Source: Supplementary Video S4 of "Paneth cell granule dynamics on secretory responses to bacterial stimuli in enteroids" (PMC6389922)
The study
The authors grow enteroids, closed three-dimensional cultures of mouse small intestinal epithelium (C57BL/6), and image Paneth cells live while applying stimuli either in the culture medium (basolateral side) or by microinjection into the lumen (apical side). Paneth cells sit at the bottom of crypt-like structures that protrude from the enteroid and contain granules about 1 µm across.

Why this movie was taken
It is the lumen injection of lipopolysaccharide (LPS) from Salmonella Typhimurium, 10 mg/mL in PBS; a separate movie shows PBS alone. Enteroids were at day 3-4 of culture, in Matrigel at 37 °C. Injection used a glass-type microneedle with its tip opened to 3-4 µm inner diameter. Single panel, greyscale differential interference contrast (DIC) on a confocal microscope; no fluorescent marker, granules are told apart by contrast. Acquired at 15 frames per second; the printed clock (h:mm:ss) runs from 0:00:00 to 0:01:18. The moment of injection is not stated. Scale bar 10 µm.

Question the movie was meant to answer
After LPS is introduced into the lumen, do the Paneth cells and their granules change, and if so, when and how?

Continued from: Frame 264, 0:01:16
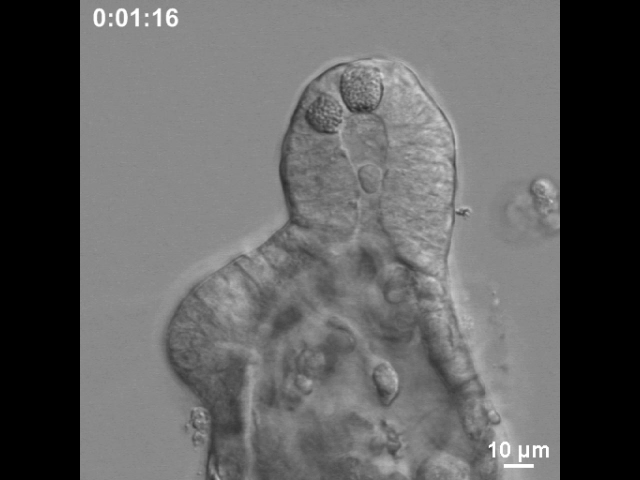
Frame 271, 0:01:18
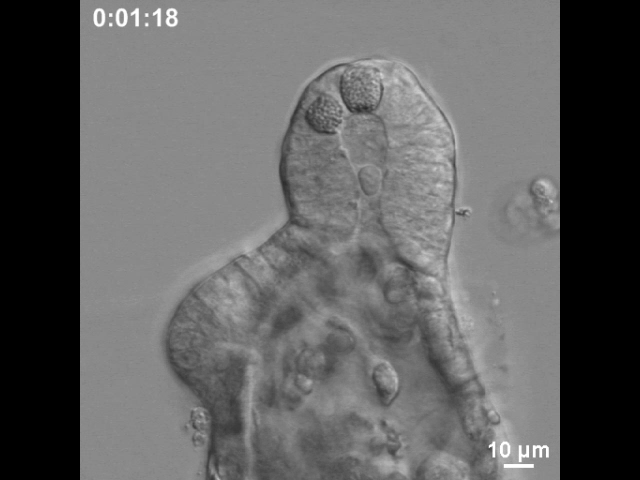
The crypt's luminal plug continues its slow outward movement, and the pocket behind it lengthens by the same half micrometre, while the rest of the enteroid is steady. The pocket is now about 17 µm long and 16 µm wide, against 12 by 14 µm at 39 s. Taken as a cylinder, it has gained more than 1,000 µm³, far more than a few 1-µm granules could occupy. Most of the gain must therefore be fluid, whether drawn in by released contents, secreted by crypt cells or leaked past the plug.

Both Paneth cells end the movie densely granular. The larger shows no gap and keeps its length. The smaller is slightly narrower toward the pocket than at 34 s, by an amount close to the error of outlining it. In other work, Paneth cells secrete in response to bacteria and LPS (PMC6893607). Here the record shows no wholesale degranulation about 57 s after inflation began, and at most a small apical loss from one cell. LPS arrival behind the plug is likely but not reported by anything in the movie.

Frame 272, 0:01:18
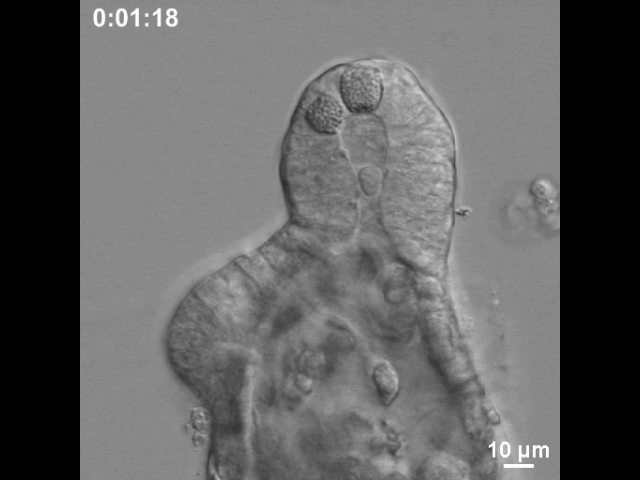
The enteroid did not visibly change in this last fraction of a second. The luminal plug, the crypt walls, the tailed body and the thinned wall of the main cavity all hold their positions. At its recent pace of roughly 0.2-0.3 µm per second, the plug would move too little to detect here, so the crypt lumen may still be expanding. The stretched epithelium shows no collapse, so it is still holding most of its injected fluid almost 50 s after the needle left.

Both Paneth cells keep the same outlines and closely packed granules, and no granule swells, vanishes or leaves a gap in this step, though so short an interval can rule out little. The movie therefore ends with both cells still mostly loaded, an opened and growing lumen at their apical faces, and a possible small apical release from the smaller cell. Whether LPS caused either change cannot be read from this movie alone.

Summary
The enteroid is a closed epithelium whose apical surfaces face a lumen, with two granule-loaded Paneth cells at the blind crypt tip. It first absorbed the needle's push elastically (3-6 s), bending at the crypt neck and recoiling with the Matrigel, and was probably pierced near 6 s. From about 21 s, injected fluid peeled the apical surfaces apart. The main body became roughly 30% wider and its walls thinned, while the crypt stayed about 57 µm wide. Pressure opened the crypt mouth at 26-29 s and drove a rounded luminal body, probably a shed cell, toward the Paneth cells; the needle was withdrawn at about 29 s. From about 34 to 37 s the crypt lumen opened beyond this plug, right up to the Paneth cells' apical faces. The main body then held its fluid, but this pocket kept growing, from about 12 by 14 µm at 39 s to 17 by 16 µm at 78 s, as the plug moved out by about 7 µm. Both Paneth cells stayed densely granular. A granule-free gap 2-3 µm deep opened at the smaller cell's apical corner between about 38 and 55 s.

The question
The answer is a possible small response, not a massive one. The larger cell does not change: its profile looks shorter after 33 s, but that step is at its basal end and coincides with refocusing. The smaller cell may release a few granules at its apical corner, starting about 17 s after inflation began. The gap deepened during steady focus, but it looked less marked after later refocusing, and no single granule is seen to fuse. In the paper's carbachol movie, release begins with similar apical gaps at about 20-30 s and removes a large part of the granules by 1.5 min, so a response of that size would have been obvious here. In the PBS movie, the injected crypt opens as far as the Paneth cells, which keep their granules until 3 min, and the lumen does not go on widening after the needle has gone. The opening itself is therefore an injection effect; the later growth of the pocket is not seen with PBS. With one enteroid of each, and a plug in only this one, that difference cannot be assigned to LPS. Delivery into the main lumen is clear; LPS arrival at the Paneth cells is likely but unproven. In other work, Paneth cells secrete α-defensin in response to LPS (PMC6893607), and secretion has been scored as loss of granule area in DIC images (PMC11567556), a measure that refocusing disturbs here.

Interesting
First, the plug moves out without slowing while the space behind it widens and lengthens, so recoil of the crypt walls does not explain it. The pocket gains more than 1,000 µm³, far more than a few granules, so fluid must enter. Paneth cell contents drawing in water, or ion-driven fluid secretion by crypt cells, could flush the crypt outward; leakage past the plug could also fill it. Confidence is good for the growth, low for the source. Blocking chloride secretion, and adding dextran to the injected fluid to see whether the pocket is diluted, would test this.

Second, the crypt opens inward: its cells shorten while its outer width holds, whereas the main body stretches outward. Crypt cells may be stiffer or more strongly held by actomyosin or matrix. I am fairly sure of the difference, not its cause. Myosin inhibition, laser cuts or softer gels would test it.

Third, the plug may limit how luminal signals reach Paneth cells, so shed cells could delay sensing. Confidence is moderate for obstruction, low for function. Co-injecting fluorescent dextran and labelled LPS, with granule-labelled Paneth cells imaged in three dimensions against PBS at matched pressure, would show when each passes and whether granules are lost.

